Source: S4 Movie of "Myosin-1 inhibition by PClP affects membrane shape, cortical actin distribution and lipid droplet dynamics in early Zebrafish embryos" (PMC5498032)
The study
The authors treat early zebrafish embryos (1-8 cells) with PClP, an inhibitor of Myosin-1 motors, or with blebbistatin, an inhibitor of Myosin-2, and compare cell division, the cortex and lipid droplets with control embryos.

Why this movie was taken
It is a zoomed-in side (lateral) view of the first cleavage furrow in live embryos held in low-melting agarose. Three panels: control (left), PClP (middle, labelled PClP; 2.5 µM in the study) and blebbistatin (right, labelled Bbi; 100 µM where the paper states it). Drugs were generally added as the first furrow was forming; filming starts about 40 min after fertilization. Images are grey bright-field, with no fluorescent marker; lipid droplets are seen unstained. The letters A and I in the control panel are the authors' annotations of phases of droplet motion (active, inactive); the white arrows in the PClP panel are also annotations. The printed clock runs from 0.0 to 45.5 min. The caption gives 2.7 s between images, but the 100 frames here are about 28 s apart by the clock. Scale bar 50 µm.

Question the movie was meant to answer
How do lipid droplets and the first cleavage furrow behave over time in each of the three conditions?

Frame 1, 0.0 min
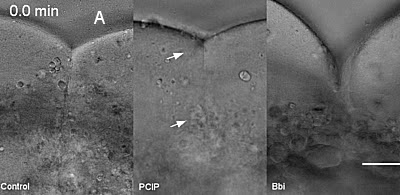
The first division splits a zebrafish blastodisc, the yolk-poor cytoplasm sitting on the yolk, into two blastomeres. In zebrafish generally, an actin-rich cortex draws the surface inward at the animal pole, then new membrane is added and the two daughter faces adhere into a septum. Cleavage is partial, so the blastomeres stay open to the yolk below. Lipid droplets are maternal fat stores, visible unstained because they refract light, and their movement reports transport and flow in the cytoplasm. The drugs ask which of these steps need Myosin-1, which links membranes to actin, and which need Myosin-2, which contracts actin.

All three embryos have already begun to furrow. In the control, a thin septum runs from the surface notch toward the yolk, with one large droplet against it and a cluster of smaller ones nearby; the authors mark this phase as active, though one frame cannot show motion. The PClP embryo also has a notch, but only a short line is clear beneath it, with scattered droplets and a granular patch deeper down. The blebbistatin blastomeres are rounded apart by a deep, open cleft, with large globules, probably yolk or lipid, near its base. Myosin-2 inhibition may have left their faces unzipped, but timing or focal plane could also contribute.

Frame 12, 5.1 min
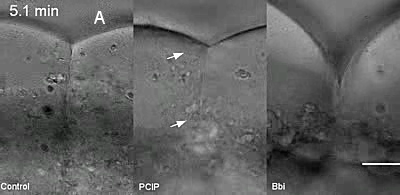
In the control, the droplets beside the first septum are on the move, which fits the active label. The cluster in one blastomere travels roughly 15-20 µm yolkward along the new partition and packs more tightly, while its neighbours change places from image to image. Meanwhile the notch does not ingress but rises about 6 µm and shallows, so droplets and surface move in opposite directions and the furrow cannot be dragging them. Cytoplasmic flow or motor-driven transport along the furrow's cytoskeleton is more likely, but bright-field cannot tell these apart.

In PClP, the septal line becomes traceable down to the granular patch within about 3 min, then fades at its deeper end. Partition formation therefore still proceeds with Myosin-1 inhibited, at least at first. Small droplets gather near the line's base, but the large droplet in the other blastomere barely travels.

The blebbistatin blastomeres remain rounded, yet their faces draw closer at the cleft base, with a faint seam below. This weakens my suggestion of complete unzipping, although a focus shift could contribute.

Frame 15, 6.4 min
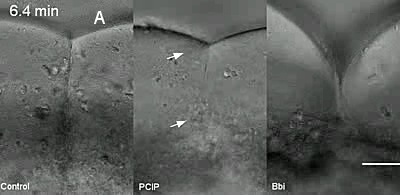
The control droplets are still active, but their traffic is not one-way. The cluster that had moved yolkward now shifts back toward the surface by some 10 µm, further than the notch, which itself rises another 6 µm or so as the furrow goes on shallowing. The cluster loosens into a chain reaching the septum. Over the same minute, a large dark droplet deeper in the same blastomere moves slightly yolkward. Opposite movements at different depths argue against uniform dragging by the furrow; local flows or directed transport along cytoskeletal tracks would fit.

In PClP, the large droplet I described as barely travelling now approaches the partition by about 10-15 µm, and its smooth outline breaks into a patch of small bodies. This could be a cluster loosening, loss of image detail, or one droplet becoming irregular, as zebrafish droplets do in their active state (PMC4650301). Droplets therefore still move with Myosin-1 inhibited. The septal line is distinct only just below the notch, and its deeper part is lost. That hints at a faltering partition, though the blurred granular patch allows for defocus.

The blebbistatin blastomeres keep their deep cleft, with the narrow seam persisting beneath it, so their faces remain close there despite Myosin-2 inhibition.

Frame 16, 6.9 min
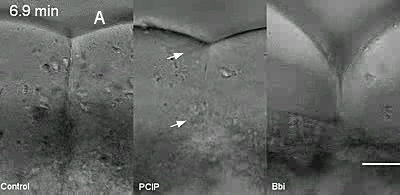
The blebbistatin blastomeres now face each other across a more continuous dark slit that runs from the base of the open V into the earlier seam. The point where the V narrows has hardly moved in this half minute, a few micrometres at most, and the outer shoulders hold still. The slit therefore looks like the end of the gradual approach of the faces over the past 5-6 min, made more visible by a sudden brightening of the view, and not a rapid closure. In zebrafish, moving adhesion components to the furrow is part of a Myosin-2-dependent maturation step (PMC2686166), so close faces here need not be adherent ones. Soft blastomeres bulging into each other would look the same.

In the control, the droplets beside the septum keep shifting individually while the notch stays at nearly the same depth, so local transport continues without ingression.

The PClP embryo hardly changes. Its septal line remains distinct only just below the notch, and the droplets in both blastomeres shift little, which is too brief a pause to call a stall.

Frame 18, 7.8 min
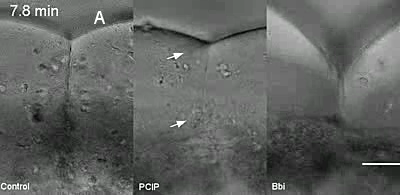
The control blastomeres keep shuffling droplets beside a partition that is barely ingressing. The cluster next to the septum spreads into separate droplets, one still near the partition, while the deeper dark droplet drifts several micrometres away from it and yolkward. Neighbours taking different paths again favours local flow or track-based transport over bulk dragging by the furrow.

In PClP, the septal line is traceable again from just below the notch to about the level of the droplet clusters. This weakens my earlier hint of a faltering partition: its deeper loss was probably partly focus, though no continuous septum reaches the granular patch. Droplets in both clusters become more distinct but travel little, so focus or slight loosening is likelier than renewed transport.

In blebbistatin, the blastomeres keep their narrow slit and open V at the same depth, with no upward closure. The granular boundary beneath one blastomere, probably cytoplasm meeting yolk, looks flatter, but compression makes slight reshaping uncertain.

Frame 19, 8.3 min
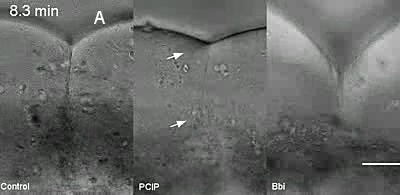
The control blastomeres now start to deepen their furrow: the notch sinks about 5-7 µm in half a minute while the shoulders on either side stay put, so the surface dips more sharply into the septum. This reverses the slow shallowing of the first 7 min. Renewed cortical pulling or a rounding up of both blastomeres, which would part their upper faces, could drive it. The droplets do not follow as a group. Those beside the septum stay near their previous depth and spread into a row reaching the partition, which again favours local flow or track-based transport over dragging.

The PClP notch holds its depth and its septal line persists. The surface-ward droplet clusters stay on both sides, while the deeper granular patch looks more spread out, perhaps by mixing or defocus.

The blebbistatin blastomeres keep the same narrow slit, with no upward closure. The granular boundary beneath one blastomere becomes irregular and slightly lower, possibly as cytoplasm and yolk rearrange, but lost detail in nearby droplets makes this uncertain.

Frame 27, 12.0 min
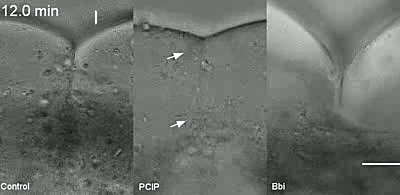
The control embryo deepens its furrow as it enters the phase the authors mark inactive, labelled from 9.2 min. The notch sinks another 12 µm by about 10.6 min, then starts back up, and one blastomere's rim rounds in beneath it, so cortical tension may be rounding up both cells. Droplet traffic slows but does not stop: several droplets in the blastomere opposite hold nearly still, and the group beside the septum dips about 5 µm with the notch and partly returns. In other zebrafish embryos, the inactive state partly overlaps cleavage (PMC4650301), so rounding and quieting could share a cell-cycle cause, though nothing here reports it.

With Myosin-1 inhibited, the septal line becomes traceable almost to the granular patch by about 11 min, strengthening the case that the partition persists. One droplet cluster closes about 13 µm on it. The notch rises roughly 6 µm, but the shoulders rise too, so the furrow keeps almost the same depth and has not yet relaxed. The granular patch spreads yolkward.

In blebbistatin, the slit persists without rising, so there is no zippering. Globules beneath one blastomere become sparse, through redistribution or defocus.

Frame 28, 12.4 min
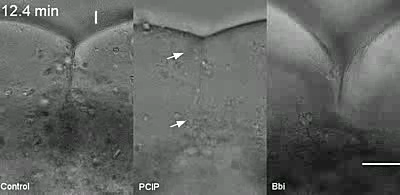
The control droplets stay largely quiet, consistent with the inactive label: those away from the septum shift by only a few micrometres, and the group packed below the notch holds its depth. Meanwhile the notch climbs about 4 µm, the blastomere rim that had rounded in beneath it flattens against its neighbour, and the septum reads as a sharper, nearly continuous line running yolkward. The upper faces are probably pressing together or adhering as the partition matures, although refocusing could sharpen the line too. The rounding of this rim was therefore brief.

With Myosin-1 inhibited, the notch and the traceable septal line persist at the same depth, and the nearby droplets barely move, so the furrow is neither ingressing nor relaxing.

The blebbistatin slit ends at the same depth, with no upward closure. A small globule cluster beneath one blastomere appears displaced by several micrometres, but the whole panel darkens, so changed focus or illumination could explain this as well as cytoplasmic flow.

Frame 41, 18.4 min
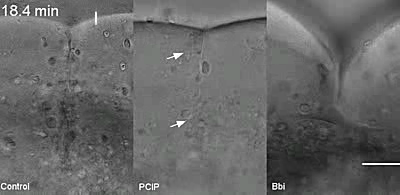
The control blastomeres flatten against each other: their notch rises about 28 µm, against roughly 12-20 µm for the shoulders, while the septum persists. Shallowing thus accompanies maturation of the partition, so it is not by itself evidence of failed division in PClP. Droplets in the upper cytoplasm drift up to about 24 µm surfaceward with the notch, and those away from the septum edge toward it, while deeper ones rise little. This slow, collective motion fits the inactive label, and suggests cytoplasmic rearrangement more than individual transport, though slight embryo movement could add to it.

With Myosin-1 inhibited, ingression resumes: the notch deepens about 17 µm from 13.8 to 15.6 min. It then recoils by about 28 µm, some 16 µm more than the shoulders, so the furrow relaxes at the surface. Beside the persisting septal line, the droplet patch gives way to one large oval droplet. Its size and its continuous path from the other side of the blastomere suggest the large droplet seen at the start with its outline restored, at least as plausibly as fusion.

The blebbistatin blastomeres keep their deep cleft and slit. Beneath one, a globule cluster is replaced by a single rounded globule nearer the surface, through coalescence or changed focus.

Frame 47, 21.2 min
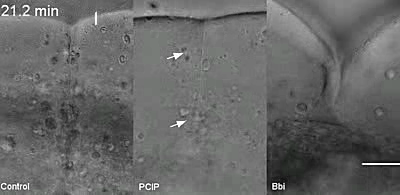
With Myosin-1 inhibited, the surface over the first furrow keeps lifting while the partition below it persists. The notch climbs about 12 µm, but the shoulders rise nearly as far, so only about 2 µm of this is further flattening; a shallow dip of roughly 6 µm remains. Most of the relaxation had thus already happened. Meanwhile the septal line becomes traceable past the oval droplet to near the granular patch, sometimes as a fine double line. The blastomeres may be flattening together as in the control, so flattening alone does not show regression. The oval droplet rises only slightly, so the lifting surface is not carrying it along. It then loses contrast without moving away, a reminder that focus alone can change a droplet's appearance here.

The control septum persists with droplets packed beside it, while peripheral droplets drift up to about 9 µm surfaceward, continuing the slow collective motion.

In blebbistatin, a curved dark edge lengthens inside one blastomere beside the slit. That blastomere's face may be rounding away from its neighbour, or a deeper fold may be entering focus. The cleft remains open above, with no sign of zippering upward.

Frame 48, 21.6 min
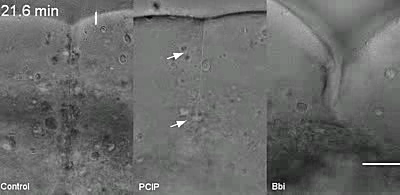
The blebbistatin blastomeres are holding their shape: the cleft stays open, the slit ends at the same depth, and the curved edge inside one blastomere neither lengthens nor moves further from the slit. A small rounded profile now stands out at the edge's upper end, perhaps a droplet or a curled bit of membrane fold entering focus. The steady spacing between edge and slit gives no support to my idea that this face is actively rounding away; a fold at another depth now seems at least as likely. Myosin-2-inhibited faces therefore remain close without visibly zipping upward.

With Myosin-1 inhibited, the surface lifts only slightly more, notch and shoulders together, and the septal line persists past the oval droplet, now mostly as a single line. The droplet stays beside it and looks rounder, probably through focus.

The control septum and its neighbouring droplets barely shift, consistent with the inactive phase, though half a minute is too short to show slow drift.

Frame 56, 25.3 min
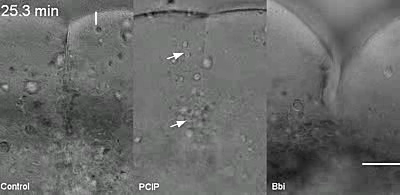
With Myosin-1 inhibited, the granular patch at the base of the partition resolves into a loose cluster of rounded lipid droplets, so I correct my reading of it as simply dispersing yolkward: at least part is stored fat gathered by the septum. They become distinct gradually from about 22 min, and another round droplet appears above them late on. Coalescence or inward transport could do this, but no merger is visible and focus contributes. The septal line reaches the cluster until about 24 min, then fades. The shoulders rise slightly more than the notch, so flattening has paused and the blastomeres round up a little.

The control septum sharpens just below a slightly shallower notch, consistent with a maturing partition. However, droplets change together between about 24 and 25 min, which points to a focal shift rather than sudden transport.

The blebbistatin blastomeres keep their open cleft without zippering upward. One droplet drifts steadily about 6 µm away from the slit, so slow cytoplasmic movement continues with Myosin-2 inhibited.

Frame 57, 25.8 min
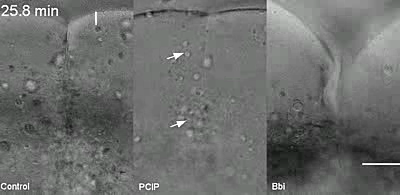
The blebbistatin blastomeres still face each other across an open cleft, and any change in their contact is small. One blastomere's rim, which had curved down against the slit, now fades out about 15-20 µm to the side of it, as if its upper face were peeling away. However, its shoulder and the slit hold their places, and image detail is lost exactly there, so I would not call this separation. The curved edge inside the other blastomere keeps its spacing from the slit, again giving no support to active rounding of that face, and there is still no upward zippering with Myosin-2 inhibited.

With Myosin-1 inhibited, the lipid droplets along the partition stay clustered in two groups without visible merging. One switches from ringed to bright without travelling, which suggests a small depth change. The shallow notch and faint septal line persist.

The control septum and its droplets shift only a few micrometres at most, consistent with the inactive phase.

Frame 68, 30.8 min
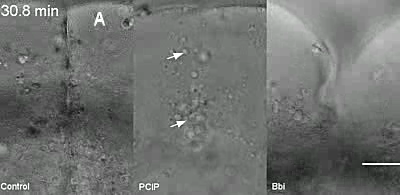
The control blastomeres leave the quiet phase: droplets rise slowly until about 29 min, then faster, and the authors mark activity again. A bright droplet travels roughly 30 µm surfaceward, and one beside the septum about 20 µm, while the nearby shoulder rises only about 10 µm. Tissue lifting therefore cannot explain all of it. Cytoplasmic flow or track-based transport resuming, perhaps with the next cell cycle, would fit. The septum persists below the notch.

With Myosin-1 inhibited, the shallow notch flattens almost completely and the septal line fades from view. Losing both makes furrow regression likelier than in my earlier notes, though defocus could hide a septum. The droplets join no comparable surge: the upper ones barely travel, while the deeper cluster looks more crowded and keeps its place.

The blebbistatin blastomeres keep their open cleft, but between 29 and 30 min one face bends beside the slit and granular material appears at its base. A refractile body then stands out near the cleft. Buckling of a soft surface is possible, but a focus shift is equally plausible.

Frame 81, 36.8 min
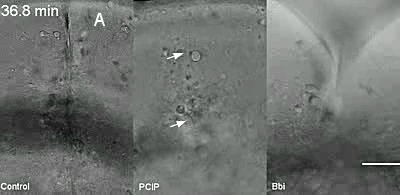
The control blastomeres stay active. Droplets near the septum keep changing position over a minute or two, with a small group ending high beside it. The darker boundary below, probably cytoplasm meeting yolk, sharpens into an arch by about 33 min, then sinks some 15 µm beneath the persisting septum. This could be cytoplasm streaming from the yolk into the blastodisc, although focus could move the boundary too.

With Myosin-1 inhibited, the surface is one smooth dome and no septum reappears, which strengthens the case for furrow regression. Droplets still form a loose column along the former partition. Near its top, the large blurred droplet turns sharp and round in a single step at about 33 min, and a ring stands out in the deeper cluster where a blurred body already lay. The whole view sharpens at that moment, so this is refocusing, with no sign of coalescence. The upper droplet shifts about 7 µm sideways in the same step, more than its neighbours, and then hardly travels.

The bent blebbistatin face straightens by about 34 min, so that bend was transient, and a globule group appears higher beside the slit. The cleft remains open.

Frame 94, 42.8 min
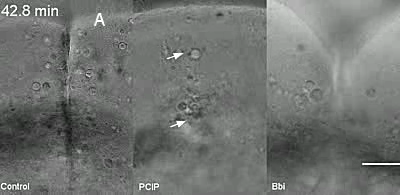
The control blastomeres round up again. From about 40 min, their shoulders sink by roughly 13 µm and curve into a reopened notch, while the septum persists and becomes traceable deeper through the dark basal zone. A cell-cycle-linked rise in cortical tension is plausible, though nothing here measures it. A droplet pair deeper in one blastomere sinks about as far as the shoulders, so part of the droplet motion is carried by this reshaping or by settling of the embryo. Others keep changing position on both sides, consistent with the active label, and by the end many round ones occupy the upper cytoplasm. Some may simply have entered focus.

With Myosin-1 inhibited, the embryo keeps one smooth, slightly more domed surface without a visible septum, further supporting furrow regression. The upper droplet moves only a few micrometres. The deeper cluster loses and regains detail with the whole view, so its changing droplets give no evidence of fusion or breakup.

The blebbistatin cleft stays open, with two facing edges beneath it but no upward zippering. Globules beside the slit look rounded by about 38.6 min and stay grouped, travelling little, although one embryo cannot show that Myosin-2 inhibition is what keeps them still.

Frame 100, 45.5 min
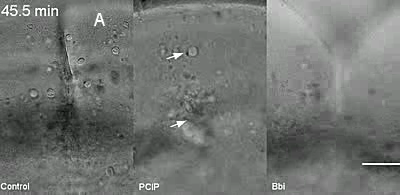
The control droplets now move mostly yolkward: those in one blastomere sink steadily by about 4-8 µm, those in the other by about 8-14 µm, while one high beside the septum holds its depth. This same-direction drift, unequal between neighbours, looks more like cytoplasmic flow, reshaping or settling of the embryo than independent transport. From about 43.7 min the septum tilts: its upper part shifts about 5 µm toward one blastomere and its middle a similar distance toward the other, so the partition behaves as a flexible sheet, perhaps pushed by unequal tension or pressure between neighbours. The deep part of the septum blurs and the shoulders fade, so I cannot tell whether the notch stays open.

With Myosin-1 inhibited, the smooth dome persists without a septum, consistent to the end with furrow regression. The upper droplet shifts only a few micrometres. The deeper cluster's round droplets give way abruptly to granules by 44.2 min, while others appear elsewhere, which suggests focus rather than breakup.

The blebbistatin cleft remains open with no sustained zippering. Its globules blur intermittently through lost focus, so their apparent change is not evidence of dispersal.

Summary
A zebrafish blastomere pair divides by drawing its surface into a furrow, then building a septum between facing membranes while maternal lipid droplets move through the cytoplasm. The control septum persists throughout, but its notch does not simply ingress: it shallows until about 7.4 min, deepens by about 20 µm to 10.6 min, flattens by 18.4 min and reopens from about 40 min. Its droplets move individually, sometimes in opposite directions, during the first 8 min, quieten around the authors' switch to inactive at 9.2 min, drift collectively while the blastomeres flatten, and surge again from about 29 min. The septum tilts by 45.5 min.

With Myosin-1 inhibited, a notch and septal line form and hold for about 14 min. The notch deepens to 15.6 min, then recoils, and the line fades by 30.8 min, leaving a smooth dome. The furrow therefore probably regressed, while droplets stayed near its former plane.

With Myosin-2 inhibited, the facing membranes draw together into a slit over the first 6-7 min, but the upper cleft stays open to the end. Furrow maturation in zebrafish, including recruitment of adhesion components, depends on Myosin-2 (PMC2686166), so blocked adhesion would fit, though nothing here reports adhesion or actin.

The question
The movie answers partly. In the control, the furrow becomes a lasting septum (0.0, 7.8, 18.4, 25.8, 45.5 min), and droplet movement alternates between active (to 9.2 min), quiet (to about 29-30 min) and active phases. With PClP, the furrow starts (0.0, 7.8 min), flattens after 15.6 min (18.4, 25.8 min) and is gone by 45.5 min; one large droplet travels to the partition early on, then droplets stay in groups along the midline and show no surge comparable to the control's. With blebbistatin, the blastomeres remain rounded around an open cleft, and their globules travel little. The study's wider side view (S1 Movie) shows the same three first-furrow outcomes. In it, third furrows still cut in beside the lost first furrow in PClP, so furrow initiation is not abolished. Furrow outcomes are clear apart from the septum's exact fate in PClP, which defocus could obscure. Droplet behaviour is less certain, because focus changes and one embryo per condition prevent reliable tracking or fusion counts.

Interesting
1. Droplets in PClP keep a midline column after the septum vanishes (36.8-45.5 min). Remnant cytoskeleton might hold them, or they may simply lack outward transport. Confidence: moderate for position, low for cause. Test: image labelled microtubules, actin and lipid together, then depolymerise each filament during regression.

2. Blebbistatin-treated faces approach gradually from the cleft base (0-6.9 min), then never close higher up. Adhesion may begin there without full Myosin-2 activity, or soft cells may merely bulge together; incomplete inhibition is also possible. Confidence: moderate for the approach, low for adhesion. Test: three-dimensional membrane and cadherin imaging with varied doses.

3. Control blastomeres deepen their notch just as droplets turn quiet (7.4-10.6 min), flatten during the quiet phase (18.4 min) and reopen the notch late in the next active phase (about 40-42.8 min). In other zebrafish embryos, inactive states partly overlap cleavage (PMC4650301), so a cell-cycle signal might coordinate cortical tension and droplet motion. Confidence: moderate for the sequence, low for the link, since only one full change of droplet state and back was seen and later divisions lie outside this view. Test: combine a cell-cycle reporter with droplet tracking and tension measurements across several divisions.

